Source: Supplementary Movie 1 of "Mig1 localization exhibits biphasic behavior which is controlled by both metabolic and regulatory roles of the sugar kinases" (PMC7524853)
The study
The authors use time-lapse imaging of living budding yeast (Saccharomyces cerevisiae) in a microfluidic chip to follow where the transcriptional repressor Mig1 is in the cell when the carbon source changes, and to test the part played by the sugar kinases Hxk1, Hxk2 and Glk1.

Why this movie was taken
It shows wild type cells, the reference for the kinase mutants. Cells pre-grown on ethanol are switched from 510 mM ethanol to 220 mM mannose and later back to 510 mM ethanol, at 30 °C. Panels, left to right: out-of-focus brightfield; Mig1-GFP (green); Nrd1-mCherry (red, a nuclear protein, marks nuclei); overlay of all three. Both fluorescence channels are linearly rescaled (200-700 AU). The printed clock runs from 0 to 840 min. The legend gives the switches as 0 and 720 min, but the frame count and stated intervals (30 min before the switch, 5 min after) suggest the mannose switch may fall near printed 240 min; this is unsure. No scale bar.

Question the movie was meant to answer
How is Mig1 distributed within individual cells over time, and does this change when the medium is switched?

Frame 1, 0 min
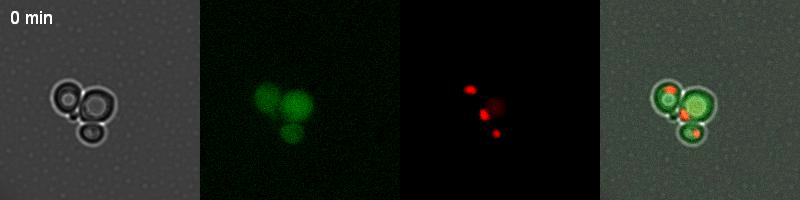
Mig1 is a zinc-finger repressor that shuts off genes for using alternative carbon sources, and its location reflects the cell's sugar state. From other work, on non-fermentable carbon such as ethanol the kinase Snf1 is active and keeps Mig1 phosphorylated, so the exportin Msn5 carries it out of the nucleus. When a fermentable hexose arrives, the phosphatase Glc7-Reg1 prevails, and dephosphorylated Mig1 accumulates in the nucleus and recruits the corepressors Cyc8-Tup1. Mannose should enter through hexose transporters and be phosphorylated before joining glycolysis as fructose-6-phosphate, so the experiment asks whether mannose sends Mig1 inward. These wild type cells, with all three sugar kinases, set the reference.

Now the cells look derepressed. In all three, Mig1-GFP is spread through the cell, with no concentration where Nrd1-mCherry marks the compact nucleus. Each nucleus sits off-centre, probably pushed aside by a large vacuole. The largest cell is brightest for Mig1-GFP and also has a faint, rounded mCherry haze away from its nucleus; vacuolar fluorescence may add to both signals, so its brightness need not mean more Mig1. The diffuse state fits ethanol-grown cells, whether mannose enters at 0 min or nearer 240 min.

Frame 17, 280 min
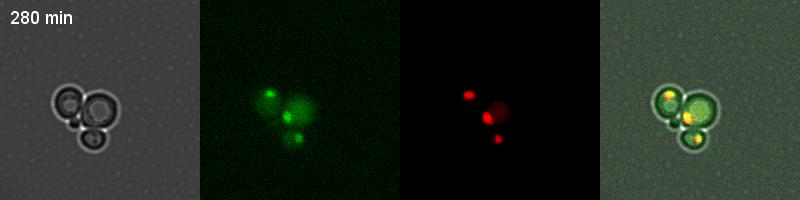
All three cells have moved Mig1 into their nuclei, as expected if mannose now signals as a fermentable sugar. Mig1-GFP stayed diffuse from 0 to 240 min. By 245 min it was concentrated on every Nrd1-marked nucleus, stronger still by 250, and it is still there at 280 min. Four steady hours followed by a joint change within 5 min place mannose arrival near 240 min, not 0.

The cytoplasm dims as the nuclei brighten while the cells' total signal hardly changes, so existing Mig1 is probably being relocated; new synthesis alone would not deplete the cytoplasm. Underneath, mannose uptake and phosphorylation probably lower Snf1 activity, letting Glc7-Reg1 dephosphorylate Mig1 so that import outpaces Msn5 export. Target gene repression should follow, but this movie does not report it.

The largest cell's rounded glow persists beside its nucleus in both channels, which strengthens the case for vacuolar fluorescence. The left-hand cell's tiny bud, unchanged on ethanol, only begins to enlarge by 280 min. The cells otherwise barely grow, so dilution or division cannot explain the shift.

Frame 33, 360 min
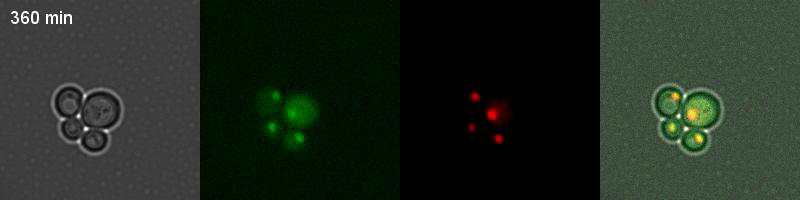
Mig1 stays nuclear while one cell completes nuclear division, so mannose supports both the sugar signal and cell-cycle progress. The left-hand cell, beside the largest one, enlarges its bud. By 335 min its Nrd1-marked nucleus has moved to the bud and stretched through the neck; by 340 min it has resolved into two, one in mother and one in bud. The mother's nucleus is left smaller and dimmer, as expected when its contents are shared.

Mig1-GFP follows the elongated nucleus and then marks both products. Yeast is known to divide its nucleus inside an intact envelope, pulled along by the spindle, so Mig1 could be inherited within it; continued import probably also helps. The daughter therefore begins with Mig1 already nuclear.

The largest cell grows slightly, and its nuclear Mig1 stands out less from the surrounding glow, perhaps from partial export or a focus change.

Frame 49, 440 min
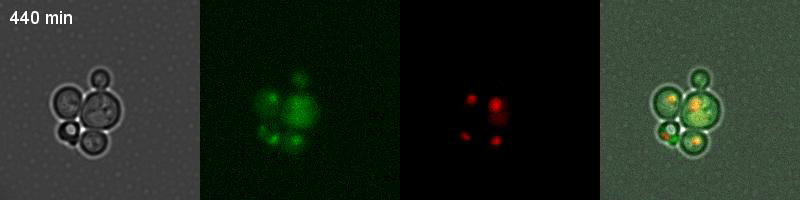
The cells are diverging: the newborn daughter pulses Mig1 out and back, and the largest cell enters a new cycle as its Mig1 loses nuclear enrichment. The daughter is nuclear at 365 min, diffuse from 370 to 380 and strongly nuclear again by 385, while its Nrd1 stays compact and its neighbours keep Mig1 nuclear, so mannose is presumably still present. A brief rise in Snf1 activity in that one cell is my guess.

The largest cell raises a bump by 400 min, a clear bud by 410, and enlarges it through 440 min, while its nucleus moves toward the neck, probably drawn by astral microtubules. The bud holds diffuse Mig1-GFP but no Nrd1 signal, so it has received cytoplasm and not yet a nucleus. In this mother, Mig1 barely stands out over the nucleus at 415 to 425 min, yet Nrd1 stays sharp. That favours partial Mig1 export over the focus change I offered earlier, though vacuolar glow lowers contrast.

The newborn daughter loses nuclear Mig1 again at 420 min, then turns lobed and strongly refractile by 430 to 435. Its Mig1-GFP patches no longer match its displaced, elongated nucleus. Damage or death is my guess; tilting could also contribute, so I would not read this last change as regulated export.

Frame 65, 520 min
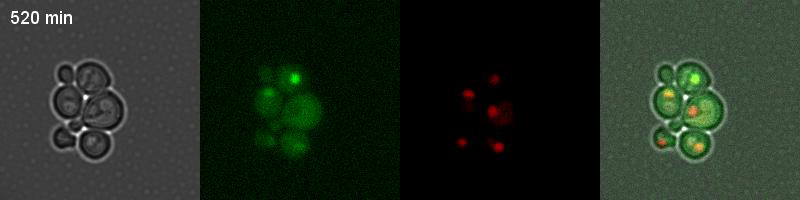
Mannose-fed cells now shuttle Mig1 in and out of the nucleus in pulses, mostly on separate schedules. The lower founder, below the largest cell, loses most nuclear Mig1 by 465 min, regains it by 480 to 485, and keeps it less strongly at 520. The left-hand founder is diffuse from 490 to 505 min, then nuclear again from 510. Nrd1 stays compact throughout, and cells in the same medium disagree, so focus or a mannose change explains this poorly. Fluctuating Snf1 or Glc7-Reg1 activity is more likely; transient Mig1 shuttling in single cells is known from other work (PMC5460408).

The largest cell divides its nucleus: Nrd1 extends into the bud at 465 min and marks mother and bud separately by 470. The mother shows weak nuclear Mig1 at 480 and 490 to 500, then loses it by 505, while the daughter concentrates it strongly at 520. A new bud appears by 490 min, probably from the left-hand founder, whose nucleus shifts toward it. Another emerges by 515 below the left-hand founder, and the largest cell's nucleus moves that way.

The refractile daughter looks ordinary from 510 min, but it has not grown and its Mig1 still does not mark its nucleus, so injury and tilting both remain possible.

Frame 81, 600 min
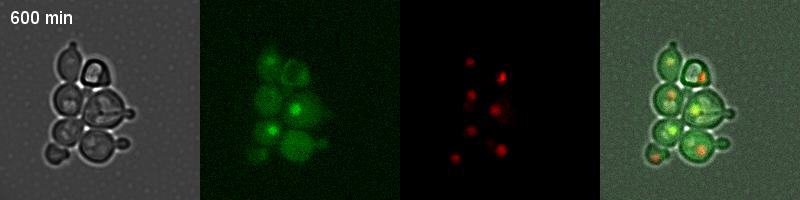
Mig1 keeps pulsing in and out of nuclei under mannose while the colony divides. The intact cells are nearly all diffuse from 530 to 545 min, apart from weak enrichment in the largest at 540, then several show nuclear Mig1 by 560. They drift apart again: the largest cell is nuclear at 555 to 560, diffuse from 575 to 585 and strongly nuclear from 590 to 600. Its left-hand neighbour holds nuclear Mig1 from 550 to 565, drops it at 570, regains it from 575 to 585 and loses it by 595. Kinase-phosphatase balance probably fluctuates separately in each cell.

Two buds gain Nrd1-marked nuclei and concentrate Mig1 there by 560 min, so newborn nuclei respond at once. The left-hand cell's nucleus reaches the upper bud at 545 and is two by 550; the largest cell's stretches into the bud below the left-hand cell at 555 and is two by 560. The upper daughter then empties its nucleus at 570, refills it strongly at 580 to 585 and empties it again by 590. New buds emerge from the lower founder, here called the lower mother, by 585, from the largest cell by 595, and probably from the upper daughter by 600.

The largest cell's first daughter turns refractile at 525 min, five minutes after its nuclear Mig1 peak. Its Mig1 shifts to a rim around an empty centre and its nucleus is squeezed aside, lasting to 600: probably vacuolar swelling or injury, not regulated export. The earlier refractile daughter hardly grows and shows no clear nuclear Mig1, which favours damage there too.

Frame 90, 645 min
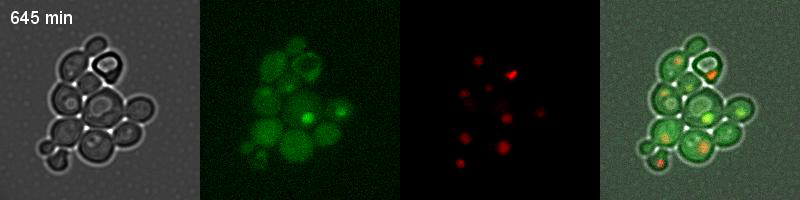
Mig1 is crossing the nuclear envelope within minutes, and cells mostly keep their own timing. The largest cell, the upper daughter and the cell below the left-hand neighbour all hold strong nuclear Mig1 at 605 min and lose it together by 610, so some losses coincide. Then they part: the cell below the left-hand neighbour is strongly nuclear at 615 and diffuse by 620, while the upper daughter is diffuse at 630, strongly nuclear at 640 and diffuse again at 645. Nrd1 stays compact in both, so changes in phosphorylation, shifting import against Msn5 export, explain this better than synthesis or degradation.

Two more nuclei divide. The largest cell's nucleus reaches the neck while its Mig1 is diffuse, and by 640 min mother and bud each hold an Nrd1 spot enriched for Mig1. The left-hand cell gives a nucleus to the bud beside it, with weaker Mig1. Division may coincide with import, but the upper daughter pulses without dividing its nucleus, so division is not required.

The lower mother shows only a weak pulse at 635 min, and its large bud still lacks a nucleus. A new bud emerges from the cell below the left-hand neighbour by 625. The refractile daughter keeps its squeezed nucleus and does not grow, which favours injury.

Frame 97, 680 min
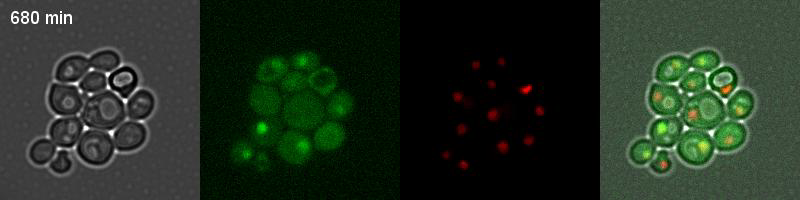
Mig1 keeps pulsing, and the largest cell now ends a long nuclear spell: enrichment holds through 670 min, weakens at 675 and is gone at 680, while Nrd1 stays compact. That is the pattern expected if rephosphorylated Mig1 is exported by Msn5. Its newest daughter holds Mig1 slightly longer, so sisters separate in timing.

Three more nuclei divide. The upper daughter and lower mother deliver Nrd1 to their buds by 655 min, and the cell below the left-hand neighbour follows between 670 and 675. Mig1 enters both upper nuclei strongly at 665 to 670. It rises weakly in the lower mother and its bud from 655, becomes strong in both at 665 and is gone from the mother by 670. Both lower-left nuclei show it from 675, more strongly at 680. Each division is therefore followed by import into both products within about 10 min, although the lower-left mother also pulses at 660, before its division, so the link is loose.

At 675 min the cells shift, and the largest cell's newest daughter turns refractile, then looks ordinary by 680. Tilting or lifting probably explains this, so refractility alone is weak evidence of injury.

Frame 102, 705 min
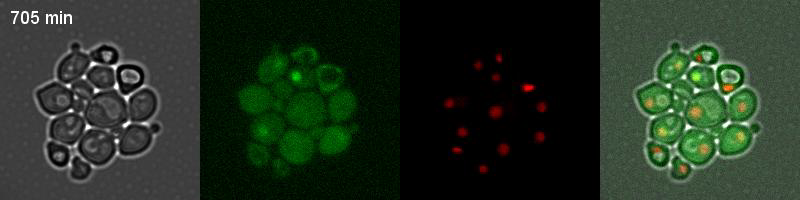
Mig1 pulses are now brief enough to come and go within five minutes. The lower mother's daughter is diffuse at 680 min, strongly nuclear at 685, largely diffuse at 690 to 695, nuclear again at 700 and diffuse at 705. The left-hand neighbour stays nuclear from 695 to 700, and the largest cell regains only weak enrichment then. Nrd1 marks these nuclei throughout, so rapid phosphorylation-dependent import and export remains the likeliest cause. By 705 min most cells are diffuse, but the small cell above the largest keeps strong nuclear Mig1. Mannose is therefore probably still present, as in the earlier shared diffuse spell.

Fresh buds on the upper daughter and the lower mother's daughter are clear by 700 min, so cells keep entering new cycles while Mig1 fluctuates.

Two young daughters turn refractile abruptly: the topmost by 695 min and the lower-left by 705. Mig1 forms a rim around a darker centre and the nucleus is displaced, suggesting vacuolar swelling, injury or tilting rather than regulated export.

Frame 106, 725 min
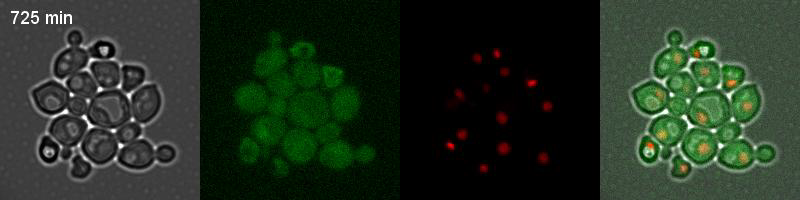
The colony is now nearly all in the Mig1-diffuse state, broken by brief, single-cell pulses. The small cell above the largest drops its strong nuclear Mig1 by 710 min, when it and most others look diffuse. The cell to the right of the largest is strongly nuclear at 720 and diffuse at 725, and the lower-left mother regains weak enrichment at 725. Nrd1 stays compact in all three, so rapid export probably still drives the losses. The legend's ethanol return at 720 min cannot explain the diffuse state, because it began earlier; whether low Mig1 now persists will be more telling.

The cell cycle continues. The largest cell's nucleus stretches at 710 to 715 and rounds up by 720, when a faint Nrd1 spot appears in the small cell to its upper left, probably its daughter. The left-hand cell's nucleus moves toward a small adjoining bud.

By 725 the long-refractile daughter abruptly shrinks and loses its empty centre. Vacuolar collapse is my guess, consistent with injury.

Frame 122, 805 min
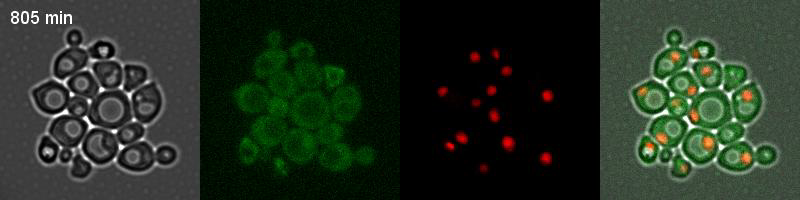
The cells now hold Mig1 outside their nuclei without the pulses seen on mannose, consistent with the scheduled return to ethanol near 720 min. No intact cell shows clear nuclear enrichment from 730 to 805 min, while Nrd1 stays compact and brightens from about 740. Renewed Snf1 activity probably keeps Mig1 phosphorylated and exported. Mean Mig1-GFP drops about 8% between 720 and 725 min, then drifts down; less protein could explain this, and bleaching the slow part.

Growth almost stops: the colony's area rises about 14% from 705 to 725 min but only about 3% from then to 805. Four small buds (topmost, far right, between the largest cell and lower mother, and beside the lower-left mother) barely enlarge and gain no Nrd1 spot. One division still finishes: the left-hand cell's small adjoining bud holds a faint Nrd1 spot from 730 min. The lower mother's nucleus is elongated from 735 to 795 min, then rounds up without a second spot.

Vacuoles become large and rounded, excluding Mig1-GFP, probably through fusion. Yeast vacuoles swell and fuse in hypotonic medium (PMC9282455), so loss of mannose as an osmolyte could contribute alongside sugar loss. The largest cell's first daughter, which collapsed at 725, loses its bright Nrd1 spot by about 735, suggesting nuclear breakdown and death, although focus could contribute.

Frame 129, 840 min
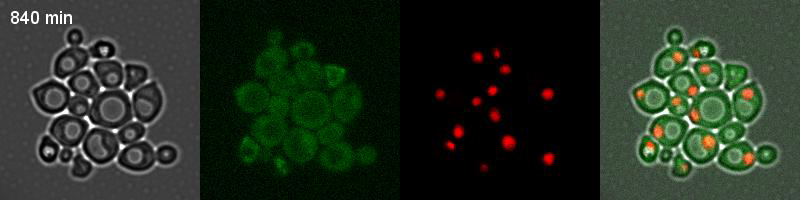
The cells keep Mig1 out of their nuclei to the end, so the mannose response has reversed and the ethanol-like state is stable. No intact cell shows a clear pulse from 805 to 840 min, giving about 110 min of quiet since 730; on mannose, the colony rarely went more than about 30 min without a strongly nuclear cell. Sustained Snf1 activity with Msn5 export would explain this, although the dim Mig1-GFP could hide weak enrichment.

Growth remains paused: no new bud appears, no nucleus divides, and the four small buds still lack an Nrd1 spot, so their mothers appear held before nuclear division. Yeast moved from sugar to ethanol often lag while building respiratory and gluconeogenic enzymes; Mig1 export should help derepress some of their genes, which this movie does not report. Nuclei still shift beside the large vacuoles, as in the lower-left mother.

The left-hand cell's newest daughter steadily brightens for Nrd1, and the colony's summed Nrd1 signal has about doubled since 725 min, probably through mCherry maturation without dilution by growth. The damaged-looking cells keep their Mig1-GFP rims or patches, without recovery.

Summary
Mig1 represses genes for alternative carbon sources. From other work, Snf1 phosphorylation promotes its export by Msn5, and Glc7-Reg1 reverses this, so its location reports sugar state. On ethanol, the three cells kept Mig1 diffuse and barely grew through 240 min. By 245 min all had begun to concentrate it on Nrd1-marked nuclei, strongly by 250, while the cytoplasm dimmed and total signal held, which favours relocation over new synthesis. Mannose therefore probably arrived near 240 min.

The joint response then broke up. One nucleus divided at 335-340 min with Mig1 nuclear; its daughter gave the first pulse, out from 370 to 380 and back by 385, and the largest cell's enrichment faded by 415-425. From about 465 to 725 min, the dividing cells moved Mig1 in and out in pulses, some within five minutes and mostly on separate schedules, although some losses coincided, as at 610. Probably each cell's kinase-phosphatase balance fluctuated. Several young daughters turned refractile and stopped growing, probably injured. Most cells were already diffuse by 705-710 min, before the scheduled ethanol return at 720. From 730 to 840 min no intact cell showed a clear pulse, growth nearly stopped and vacuoles became large and round.

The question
The movie answers this clearly for mannose addition and only partly for its removal. Mig1 is diffuse through 240 min and nuclear in all three cells from 245, still at 280. Its distribution on mannose then varies between cells and over time: mixed at 440 min, strongly nuclear in the largest cell and its daughter but diffuse in most others at 645, and mostly diffuse at 705 with one bright nucleus. Pulses cease by 730, and 840 shows no clear enrichment. Because Mig1 was mostly diffuse before 720 and later dimmed, the evidence for an ethanol response is persistent quiet, about 110 min against gaps of some 30 min at most on mannose, together with the growth arrest from 725. The switch is unmarked, few cells are shown, and one strain cannot assign kinase roles.

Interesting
First, a shared, sustained response becomes separate pulses while mannose is presumably still present; between the lower founder and the other two, Mig1 timing is essentially uncorrelated after 465 min. This could mean adaptation followed by noisy Snf1 or Glc7-Reg1 activity. I am confident of the pulses, less of the cause; imaging Mig1 with a Snf1 activity sensor, at constant mannose and in phosphosite mutants, would test it.

Second, after each of the nine nuclear divisions from 340 to 675 min, both products hold Mig1 within about 10 min, but not after the two at 720-730. The cell cycle may bias import, yet pulses are frequent and the upper daughter pulses at 640 min without dividing, so confidence is low. Aligning many single-cell traces to nuclear division, then arresting the cycle, would test the link.

Third, after 740 min summed Nrd1 rises, about doubling from 725 to 840, as Mig1-GFP dims and vacuoles round up. Slower dilution with mCherry maturation could raise Nrd1, lower Mig1 abundance or bleaching could dim GFP, and losing mannose as an osmolyte could swell vacuoles. The changes are clear, their causes uncertain; swapped tags, unilluminated controls and an osmotically matched switch would help.

